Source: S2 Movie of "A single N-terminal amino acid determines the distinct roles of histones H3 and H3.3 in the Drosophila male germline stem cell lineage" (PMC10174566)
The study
The authors swap the amino acid at position 31 between histone H3 and the variant H3.3, express normal or mutant histones in early male germ cells (nos-Gal4 driver), and compare how older and newly made histones are distributed during cell division.

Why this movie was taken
It follows normal (wild-type) H3 in a spermatogonial cell (SG), a germ cell in the amplifying divisions after the stem cell stage, for comparison with germline stem cells. A heat shock switches the fluorescent tag on H3, so old and new H3 carry different tags. Dissected adult testes were filmed live, 22-30 h after heat shock for H3. Panels: merge, old H3, new H3. The labels give old H3 as green and new H3 as red, but in the merge green seems to match the "New H3" panel, so the colour assignment is unsure. Dashed outlines are not explained. Each frame is reconstructed from 10 optical sections 1 µm apart; 5-min interval; printed clock -35 to 05 min, zero = metaphase. Scale bar 5 µm.

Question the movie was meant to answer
How are old and new H3 distributed between the two daughter chromatin sets when an SG divides?

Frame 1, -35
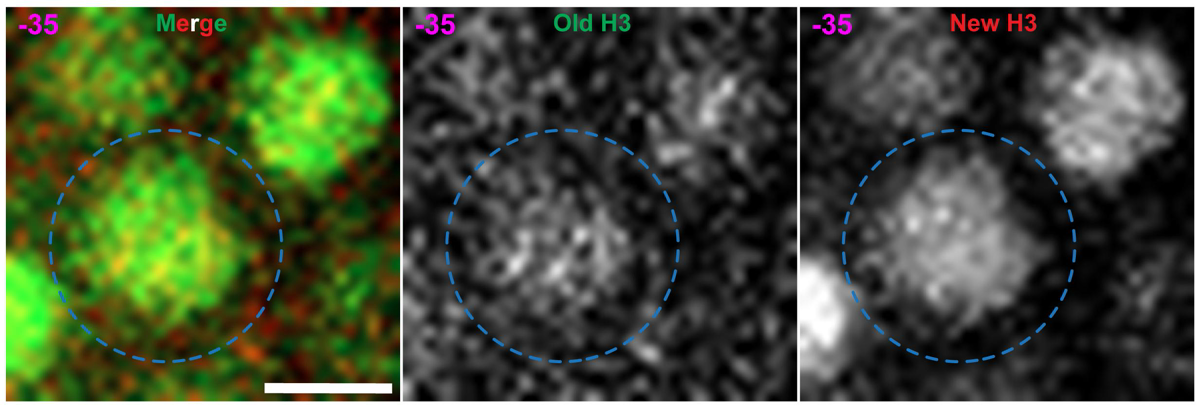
A spermatogonium is an amplifying germ cell that divides in a cyst of sisters joined by cytoplasmic bridges. Its DNA is wrapped around histones, and H3 is normally deposited during S phase: old H3 is recycled behind the replication fork while newly made H3 fills the gaps. The heat shock switched the tag 22-30 h ago, so H3 made earlier and later can be followed separately onto the sister chromatids. In earlier work, germline stem cells kept more old H3 in the self-renewing daughter, whereas spermatogonia shared it about equally. This division tests the equal case with normal H3.

Thirty-five minutes before metaphase, the outlined cell is still in interphase, probably G2. Its chromatin fills a rounded nucleus about 6 µm wide, with no separate condensed chromosomes. New H3 is spread throughout with a few brighter foci, perhaps compact heterochromatin. Old H3 is grainier but clearly occupies the same nucleus, more than twice as bright there as in the surroundings. Replication and turnover should have diluted it, but the two panels may be scaled differently, so their brightness cannot say which pool is larger. Neighbouring nuclei carry different amounts of new H3, probably reflecting different cell histories or expression levels. The merge colours conflict with the labels, so I follow the single-channel panel names.

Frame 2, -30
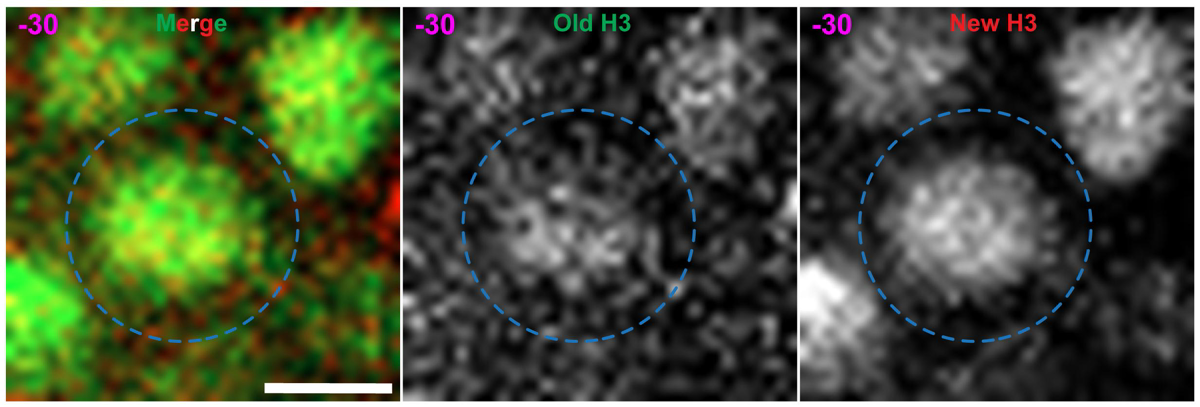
The spermatogonium remains in interphase, probably still in G2, with no sign that its chromosomes have begun to condense. New H3 still fills a rounded nucleus with fine, uneven texture, and the cytoplasm around it stays dark, so the tagged histone is held in the nucleus, in nucleosomes or as a soluble nuclear pool that this movie cannot separate from them. The nucleus looks slightly smaller and more oval than five minutes ago, about 5.8 by 5 µm, but a small rotation or focus shift could do the same, so I would not call it early prophase.

Old H3 remains grainy and overlaps the same chromatin. Its bright grains have not kept the same pattern, and neither have the new H3 foci, so at this signal level they are poor evidence for stable old-rich or new-rich domains, and my suggestion of heterochromatin for those foci is weakened. Any separation of old from new H3 between sister chromatids would be hidden here, because the sisters are still intermingled in decondensed chromatin.

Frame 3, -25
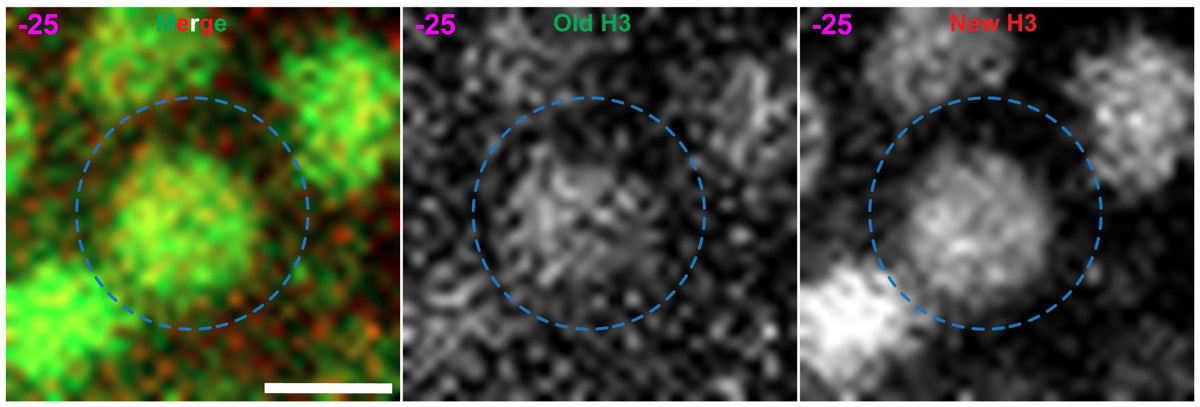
The spermatogonium is still in interphase, most likely late G2, and its chromatin has not visibly condensed. New H3 fills a round nucleus just under 6 µm across, with a fairly even texture and no threads or chromosome-sized clumps. The nucleus has not clearly shrunk since the last frame, so the slight compaction I noted then has not developed into a trend. Cyclin B-Cdk1 and condensin activity, which drive chromosome condensation in other dividing cells, are probably still low here, though nothing in this movie reports on them.

Old H3 is faint but spread over the same nucleus, and its grains have rearranged again, so they still give no sign of stable old-rich domains.

The strongly labelled neighbour now shows more of its nucleus beside this cell, probably because the tissue drifted or the focus shifted. Its much higher new H3 hints that it belongs to another cyst, since bridged sisters share cytoplasm, but depth could also contribute.

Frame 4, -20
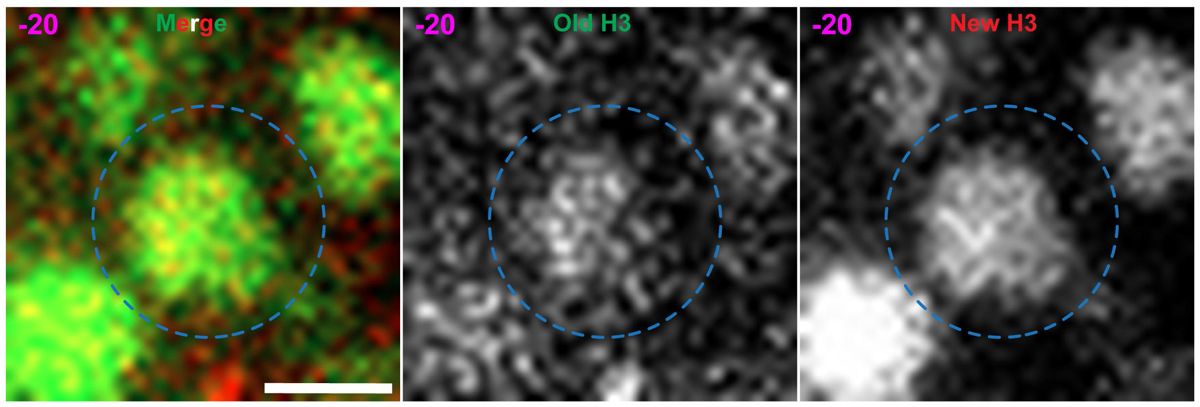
The spermatogonium is still in interphase, most likely late G2, and its chromatin has not condensed into separate chromosomes. New H3 still fills a nucleus a little under 6 µm across. It shows a short bright streak, but its texture as a whole is no coarser than five minutes ago. In other cells, early prophase begins with general coarsening as condensin gathers chromatin into threads; one streak, in a signal whose grain rearranges every frame, does not show that.

Old H3 is stronger over one side of the nucleus and weak toward the opposite edge, where new H3 is still present. A milder bias in the same direction was visible five minutes ago. Old-rich chromatin could occupy that side, but noise in this grainy signal could also explain it. Either way, it says nothing yet about sister chromatids, which have not resolved. The neighbouring nuclei brightened and faded in opposite directions, which suggests a focus shift rather than histone gain or loss.

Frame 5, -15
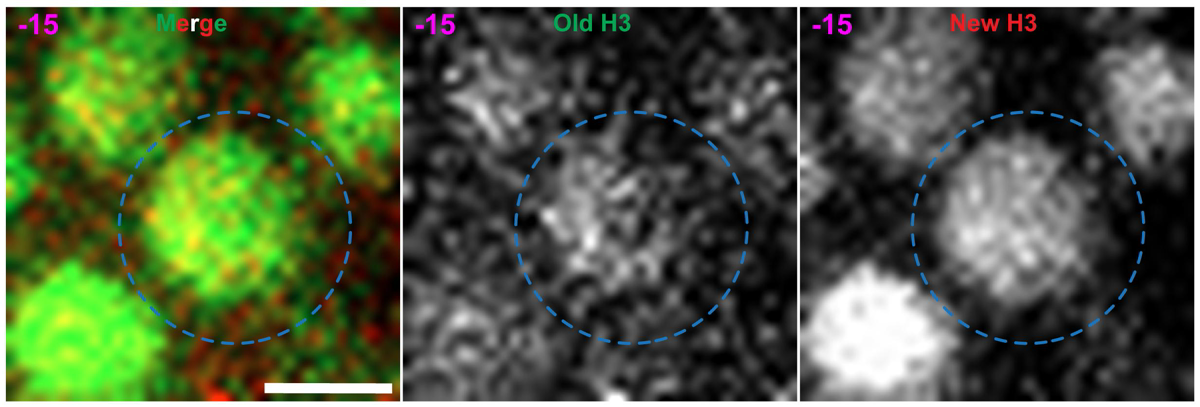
The spermatogonium has still not condensed its chromosomes 15 minutes before metaphase, so most visible condensation must fall in the remaining quarter of an hour. New H3 fills a rounded nucleus about 6 µm across, and the streak seen at -20 has gone, as expected of flicker rather than a condensing thread. Late G2 still fits, although very early prophase could be missed at this resolution.

Old H3 again favours the same side of the nucleus, even as its individual grains change. That persistence makes a real regional bias more plausible, perhaps because chromatin there exchanges its histones slowly. New H3 is also somewhat weaker toward the opposite edge, so part of the bias may simply reflect less chromatin in focus there. It remains a pattern within one nucleus, not between sister chromatids.

One neighbouring nucleus gained signal in both H3 channels together, as expected from movement into focus rather than histone synthesis.

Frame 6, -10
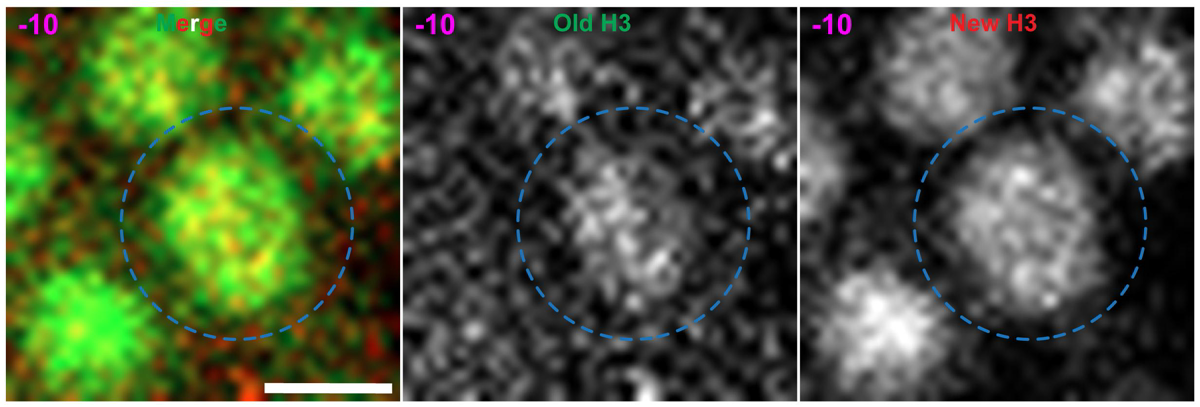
The spermatogonium may be entering prophase, though separate chromosomes still cannot be made out ten minutes before metaphase. New H3 now looks clumpier, with brighter patches separated by darker gaps, as expected if condensin is starting to gather chromatin. The nucleus has become slightly oval, about 6 by 7 µm, so its chromatin is reorganising locally at most, without yet drawing together as a whole. The coarsening is still only modestly above earlier flicker, and a neighbouring nucleus looks grainier too. That could be noise or focus, or shared cell-cycle timing if the two are cyst sisters, which the movie cannot establish.

Old H3 now runs as a band from the previously favoured side toward the lower end of the nucleus, and stays weak along the opposite flank where new H3 is clear. The regional bias therefore persists but has changed shape, perhaps through nuclear rotation or noise. It still cannot be assigned to sister chromatids.

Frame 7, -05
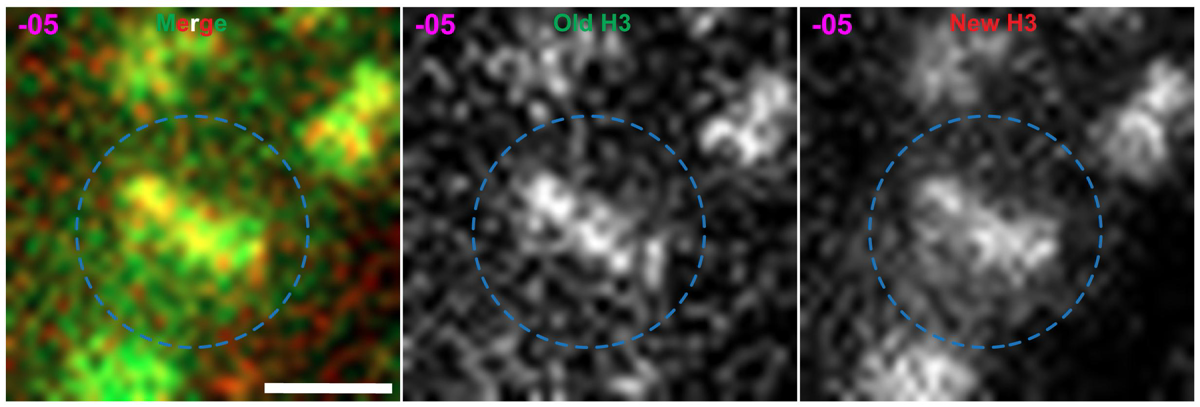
The spermatogonium has entered mitosis: within five minutes its rounded nucleus has been replaced by a condensed chromatin bar about 6 µm long and 2 µm wide. It already resembles a metaphase plate, though with metaphase set at zero it is probably late prometaphase, with spindle microtubules drawing the chromosomes into line. The coarsening at -10 was therefore more likely real prophase.

New H3 now also forms a weak haze through the previously dark cytoplasm, probably an unincorporated pool released as the nuclear envelope opened or became leaky; live germ cells are known to carry new H3 that is not on chromosomes (PMC9134767). The chromatin signal agrees: condensation makes old H3 brighter on the bar, but new H3 gets no brighter, and its total on chromatin falls to about half while old H3 falls less. Old H3 shows no clear matching haze, but its noise could hide one.

Both histones occupy the bar. Old H3 is slightly stronger toward one end and new H3 toward the other, a shift no larger than those seen in interphase, which does not show how sisters will separate.

Two neighbours have also become smaller and irregular and gained old H3 relative to new, which suggests synchronous mitosis in a shared cyst, while the strongly labelled neighbour still looks broad.

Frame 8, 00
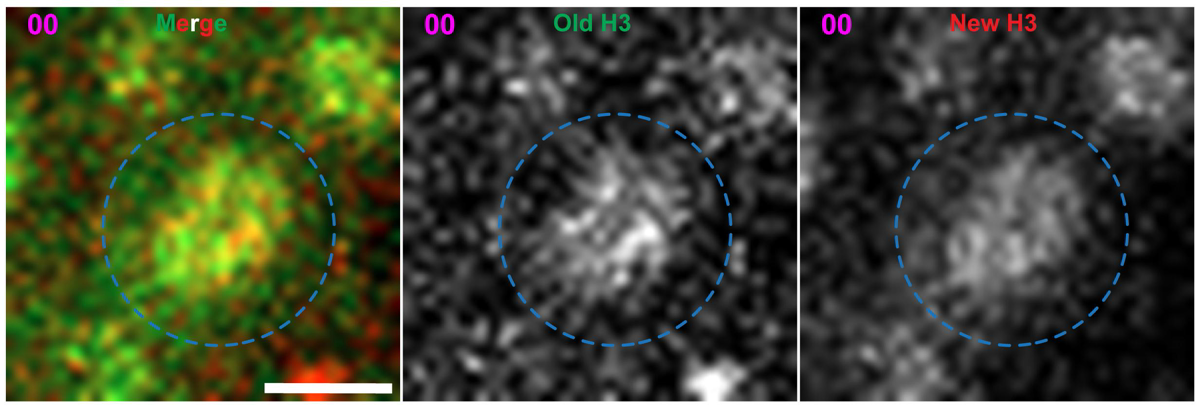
The spermatogonium is at metaphase by the movie's clock, but its chromatin is no longer the narrow bar of five minutes ago. Both H3 pools now occupy a broader, dimmer oval, about 6.5 by 4 µm in new H3, with its long axis roughly across the former bar. Either the plate has turned or tilted toward a face-on view, or sister chromatids have begun moving apart in early anaphase without resolving into two sets. The second reading would make -05 closer to true metaphase, but without a clear gap or a spindle marker I cannot choose. The cell has not returned to interphase: new H3 still hazes the cytoplasm, so no nucleus has re-formed to hold it, and the chromatin is still richer in old H3 relative to new than it was before mitosis.

Old H3 is patchy and new H3 more even, yet they overlap across the whole oval. The end-to-end bias seen in the bar is no longer recognisable, so it was probably noise or an effect of orientation. No daughter sets can be compared yet.

The neighbour that looked most compact has also broadened in both channels, which could reflect synchronous mitotic progress or a shared change of focus.

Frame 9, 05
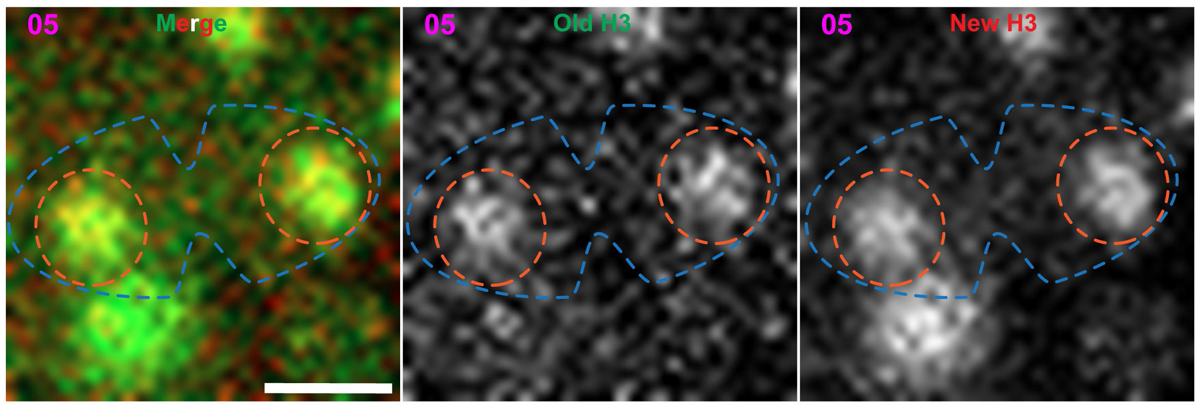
The spermatogonium has segregated its sister chromatids into two compact sets, each about 3 µm across and centred about 9 µm apart. It is in late anaphase or telophase: spindle forces have pulled the sisters apart, and the drawn outline's pinched waist fits a cleavage furrow. Spermatogonia normally stop short of full abscission, leaving a ring canal, but its formation is not visible here. The sets lie on a line only about 40° from the former bar, not straight across it as sisters leaving a fixed plate would be. The spindle or the whole cell has therefore probably turned since -05, and the oval at 00 remains either a turning plate or early anaphase.

Both daughter sets carry old and new H3. Measured in matching circles, old H3 agrees within about 6%. New H3 agrees within about 7% around each core; wider circles make one set brighter, but only by taking in light from the strongly labelled neighbour beside it. The old-to-new ratio is nearly identical in the two sets. Neither pool has gone mainly to one daughter, consistent with near-equal inheritance. Presumably both sister chromatids received comparable recycled and new H3 at replication, though sums through the whole depth of the cell would be needed to establish the ratio.

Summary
A spermatogonium packages its DNA with recycled old H3 and newly made H3, normally laid down during replication. Both pools then pass through mitosis on the sister chromatids. From -35 to -15 this cell stayed in interphase, probably G2: both pools occupied a rounded nucleus about 6 µm wide, with old H3 much grainier. At -10 new H3 became clumpier than in any earlier frame, probably prophase. By -05 the chromatin had condensed into a bar carrying both histones, while a new H3 haze filled the cytoplasm and about half the new H3 signal left the chromatin, suggesting that the nuclear envelope had opened or become leaky. At clock 0 the haze persisted and the chromatin formed a broader oval across the former bar, either a turning plate or early anaphase. By 05 two compact sets lay about 9 µm apart within a pinched cell outline, consistent with late anaphase or telophase. They lay only about 40° from the former bar, so the spindle or cell probably turned. Condensation and segregation took roughly 15 minutes after a long, visibly quiet interphase. Replication, condensin activity and the spindle were not observed directly.

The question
Both daughter chromatin sets inherited old and new H3 in similar amounts: the two agree within about 7% for each pool, and their old-to-new ratios are nearly identical. The movie therefore answers the question partly, in favour of near-equal distribution, as reported for spermatogonia in earlier work. The evidence is essentially clock 05, the only frame with separated sets. The old-new difference along the bar at -05 is within interphase scatter and cannot show how sisters were partitioned, and clock 0 shows no resolved sets. Old H3 is noisy, a bright neighbour lies close to one set, the pairing of the sets rests on the drawn outline after a five-minute gap, and this is one cell. Modest asymmetry cannot be excluded without background-corrected sums through depth from many divisions. How far fly stem cells differ from this equal pattern is itself debated (PMC12993947).

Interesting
1. New H3 spread outside the chromosomes at -05 and 0, after a dark cytoplasm in interphase, and the old-to-new ratio on chromatin rose from about 0.7 to 1.2. This could be a free, chaperone-bound pool released at mitosis; such non-chromosomal new H3 is known in live germ cells (PMC9134767). In the study's germline stem cell movie, new H3 likewise dims on chromatin entering mitosis while old H3 brightens. I am fairly sure of the release, less of its cause or its absence for old H3. A nuclear envelope marker and FRAP of each tag would test it.

2. Two neighbours also became smaller and irregular at -05, and their old-to-new ratios rose together, suggesting synchronous mitosis in a shared cyst. A focus shift alone should not change the ratio this way, so confidence is moderate to good. Fusome or ring canal labelling with a mitotic marker would establish cyst membership and timing.

3. The neighbour with the strongest new H3 has weak old H3, clearest at -15, and did not clearly condense with the others, whereas another neighbour carries relatively more old H3. Compared within interphase, because the ratio itself shifts at mitosis, the cells may differ in divisions since the switch, switching efficiency or expression. I am fairly sure of the difference, unsure of its cause. Tracking cysts from heat shock with an S-phase marker, and a tag-swapped control, would help.

